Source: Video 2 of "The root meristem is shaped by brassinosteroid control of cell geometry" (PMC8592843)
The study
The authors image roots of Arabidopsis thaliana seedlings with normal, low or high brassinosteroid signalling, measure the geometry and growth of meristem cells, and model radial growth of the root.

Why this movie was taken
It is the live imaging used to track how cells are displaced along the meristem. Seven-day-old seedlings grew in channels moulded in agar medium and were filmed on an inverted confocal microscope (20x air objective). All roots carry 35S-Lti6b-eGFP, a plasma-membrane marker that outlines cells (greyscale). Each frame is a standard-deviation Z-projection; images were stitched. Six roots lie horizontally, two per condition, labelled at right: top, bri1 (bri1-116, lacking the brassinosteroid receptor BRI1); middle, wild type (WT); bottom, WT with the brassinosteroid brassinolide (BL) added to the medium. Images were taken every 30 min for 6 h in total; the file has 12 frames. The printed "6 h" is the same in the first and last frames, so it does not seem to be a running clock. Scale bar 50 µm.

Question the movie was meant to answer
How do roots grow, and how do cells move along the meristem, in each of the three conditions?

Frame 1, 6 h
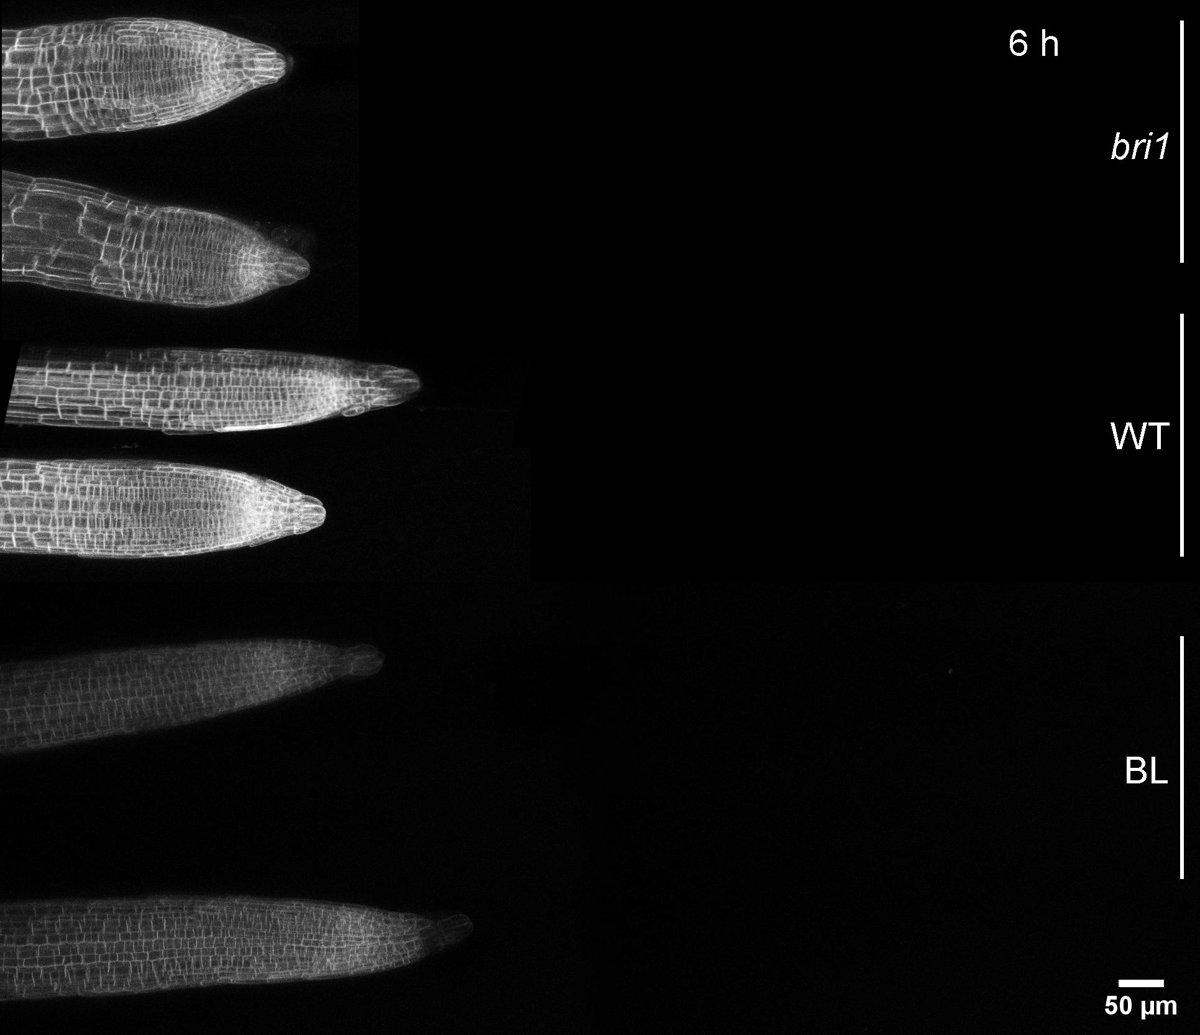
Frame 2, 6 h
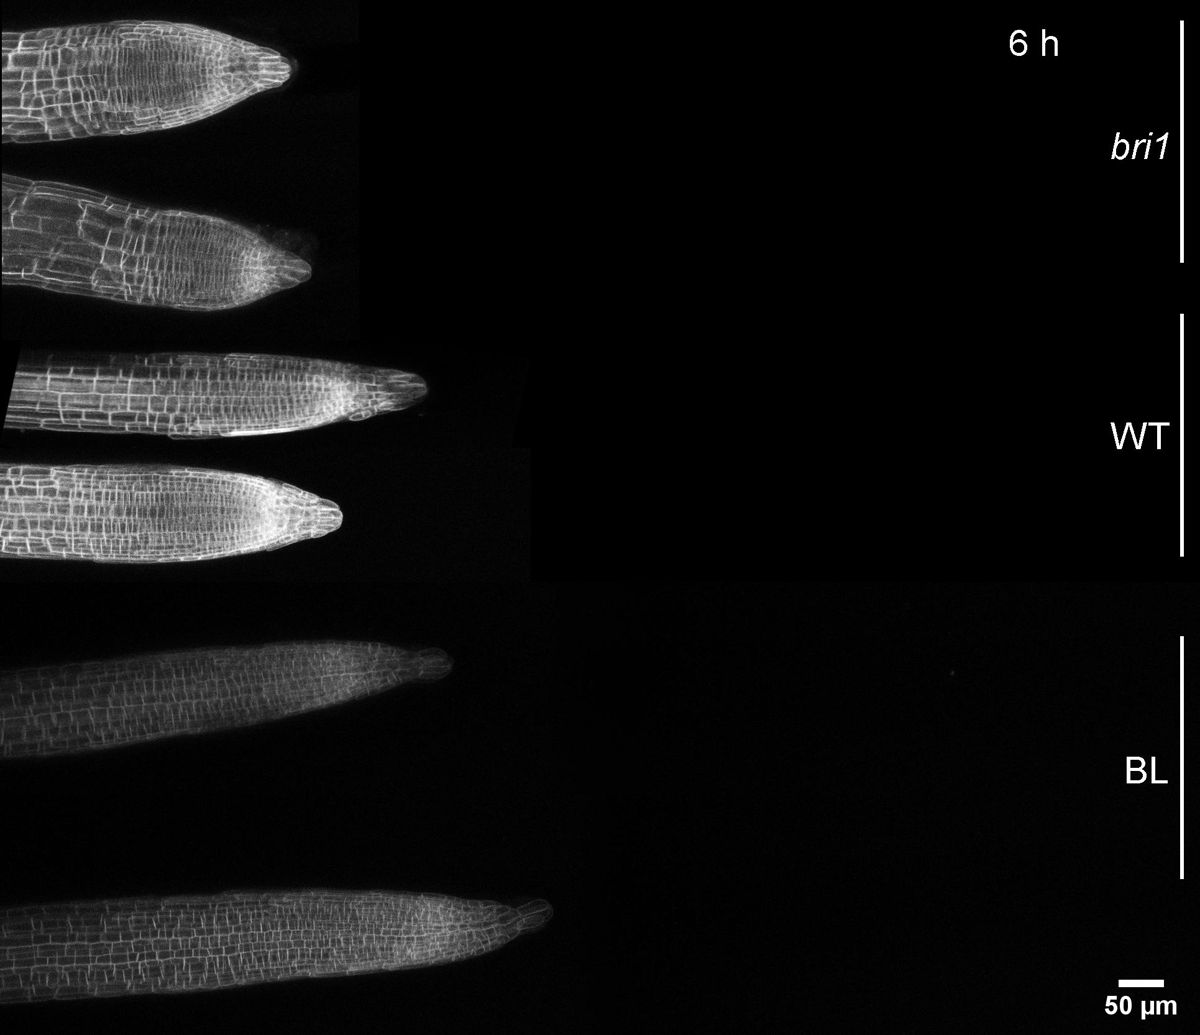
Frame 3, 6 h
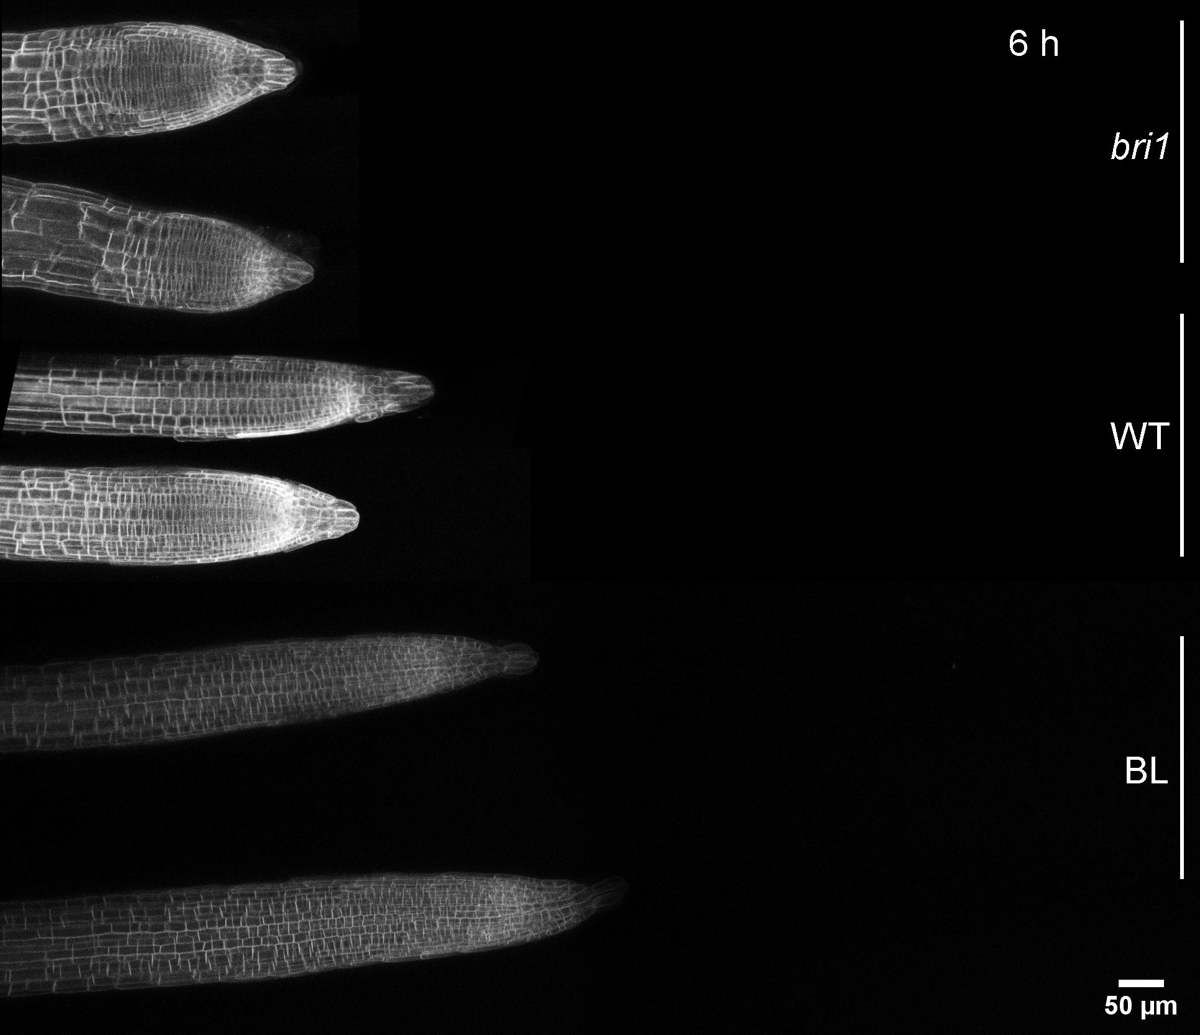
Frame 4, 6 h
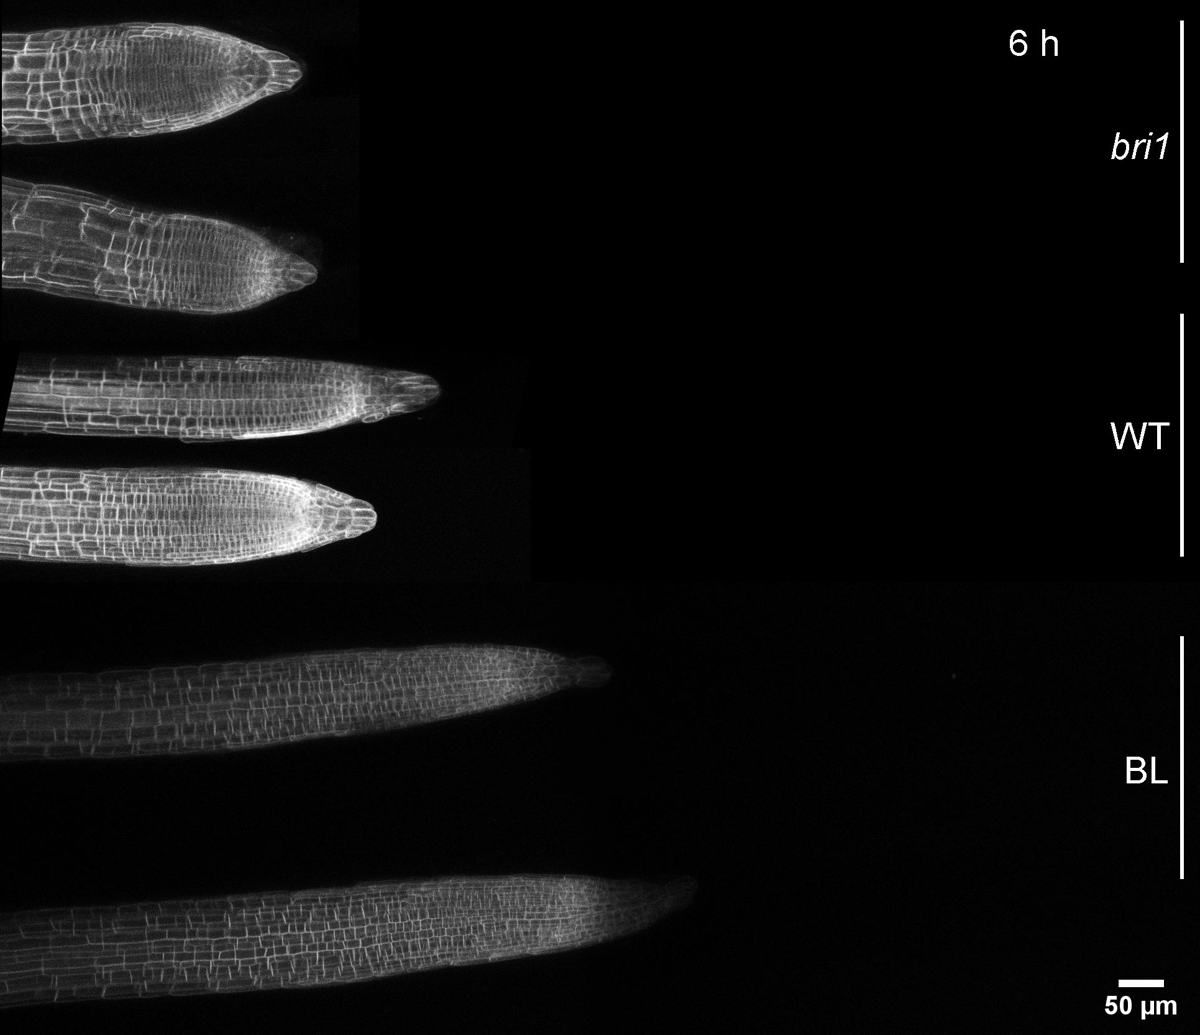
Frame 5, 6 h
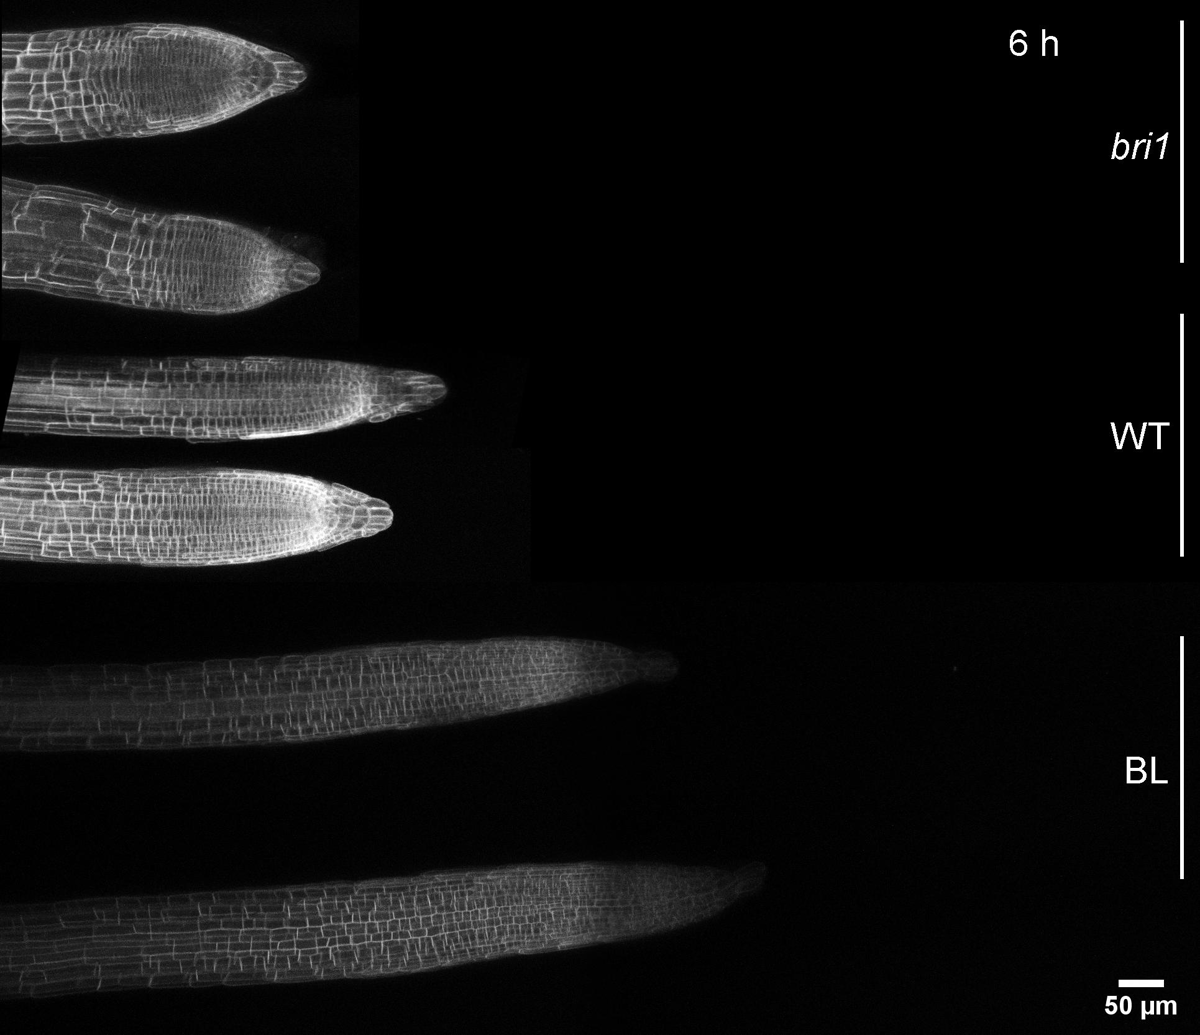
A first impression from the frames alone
WT may be the unusual condition: BL roots grow at a rate closer to a vigorous seedling root, and WT looks restrained. Seen: WT tips gain about 7-9 and 14-19 µm per interval, BL tips about 65-94 µm. Assuming 30-min steps, that is roughly 14-39 and 130-190 µm/h. Established: unstressed Arabidopsis seedling roots commonly extend at about 100 µm/h or more, and added brassinolide is often reported to leave root length unchanged or reduce it, depending on dose and duration. Inference: much of the large BL/WT ratio could come from WT being inhibited by the channel, transfer, light or age, with BL preventing or overriding that restraint. This differs from BL pushing a normally growing root beyond its usual rate.

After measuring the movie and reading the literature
Imaged control roots grew abnormally slowly; hormone-treated roots didn't
In this movie both untreated roots and both receptor-mutant roots (4 of 4) elongate several times slower than roots of the same kinds on the authors' own plate photograph, while both hormone-treated roots (2 of 2) elongate at about plate speed, so part of the 4- to 10-fold hormone effect on tip speed may come from slow controls; the cause is untested.

The decisive test is missing: no unscanned roots in channels exist in the files, and laser settings per condition are unknown. What follows is a comparison, not a proof of cause, with two roots per condition.

The first reader's numbers hold. Tips advance 7.7 and 16.7 µm per frame in wild type, about 75 µm in both brassinolide (BL) roots and 3-4 µm in both bri1 roots. At 30 minutes per frame that is 15 and 34, about 140-153, and 6-10 µm/h.

Which condition is unusual? In one wild-type root, velocity falls to zero about 500 µm behind the tip, so the whole growth zone is in view and is weak: peak local elongation is about 9% per hour. The second peaks near 17%, not far below a published mean of 23.7%, but its tip is still slow. BL roots have a growth zone of about 1.1 mm and a peak near 28%.

The paper's plate photograph of seven-day seedlings shows wild-type and BL roots of similar length, roughly 20-23 mm by eye. Wild type therefore averaged over about 120 µm/h on plates; BL on plates matches BL in the movie. bri1 plate roots imply about 60 µm/h or more. So the title needs correcting: 4 of 4 wild-type and bri1 roots are slow here, and 2 of 2 BL roots are not. In the 3D set of Video 3, imaged every 3 hours and kept vertical between sessions, wild-type and BL patches extend at similar mean rates, 8 and 9% per hour, and a marked wild-type cell travels much further than this movie predicts. That is one root each.

Several facts go against a purely slow-control account. BL still lengthens meristem cells about 2-fold faster in that 3D set (Fig. 3c), and the 3-fold ratio in Fig. 3a comes from 4 wild-type and 5 BL roots. BL roots also slow during the movie. The authors' plate check of bri1 agreed with imaging; equal slowing would allow that, but so would none. The check is not described for BL.

The cause is untested. Transfer, 488 nm light, horizontal mounting or confinement could slow roots. BL may prevent this, or BL roots may have been handled or scanned differently: they are displayed dimmer, with different backgrounds.

Slow growth on confocals is a familiar hazard, so the slow baseline is ordinary. BL-conferred resistance to it was not found in nine searches, but remains a hypothesis. It needs scanned and unscanned, channel and plate roots, with and without BL, on one day.

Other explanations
1. BL simply accelerates normally growing roots 4- to 10-fold in tip speed (12%). For: Fig. 3a (3-fold), Fig. 3c (about 2-fold). Against: similar plate lengths; WT tip speed below published ranges.
2. Unequal imaging or handling between conditions explains BL's escape, not BL itself (30%; compatible with a slow WT). For: WT and bri1 are displayed brighter (means 59-127) than BL (31-54) with different background levels, so laser dose, gain or session may differ. Against: the brighter WT root is the faster one; display scaling alone may explain it.
3. Registration or cropping hides WT growth (8%). For: Methods state a drift correction; no static debris in the WT fields to test it. Against: WT1's velocity reaches zero in frame, so 15 µm/h is its complete growth.
4. WT and BL frame intervals differ (5%). For: static clock. Against: Methods say 30 min for all.
5. Mechanical restraint by the channel (low, inferred): by eye the roots are about 110-135 µm wide against the stated 160 µm channel radius; agar contact is not visible.

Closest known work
Nearest: PMC8592843 (opened, source): same roots and same BL/WT contrast, read as a BL effect; plate parity printed but not discussed against the movie. What is left as new is only the comparison: 4 of 4 WT/bri1 roots below plate speed, 2 of 2 BL roots at it.
PMC10671601 (opened): WT kinematic norms, 0.1 mm/h, 23.7 %/h mean peak, in possibly non-ideal imaging; no BL passage found. PMC5498147 (opened): limits of horizontal mounting, 50-300 µm/h; no BL passage found. PMC3120859 (opened): photo-toxicity as a limit of confocal root time lapse. PMC5567177 (opened): 10 nM BL inhibits WT root length in 15-day plants, opposite sign to the movie. PMC9525061 (opened): fast BL-induced acidification in the elongation zone; long-term root-growth effects cited at 0.1-0.25 nM. PMC13172465 (opened): BL and lateral root cap. The opened papers were read by keyword, not in full. PMC13258889 (abstract opening only): blue light and CRY1/eIF3G1 restrain root growth, a lead for 488 nm light.

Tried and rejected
Off-frame growth as the reason for slow WT: rejected for WT1 (1 of 2); for WT2 the left edge still moves, though tip speed in a fixed field would include off-frame growth. Frame drift as the cause of BL advance: rejected (speck). Static-debris check in WT fields: uninformative. Imaging damage building up during the movie: not supported for WT1, which is slow from frame 1 and steady; WT2 slows about 25% and both BL roots slow too, so some build-up is possible. BLb meristem strain: matching failed, discarded. 'WT is the odd one out': rejected, since both bri1 roots are slowed at least as much. Nine literature searches found nothing reporting BL protecting roots from imaging or confinement.

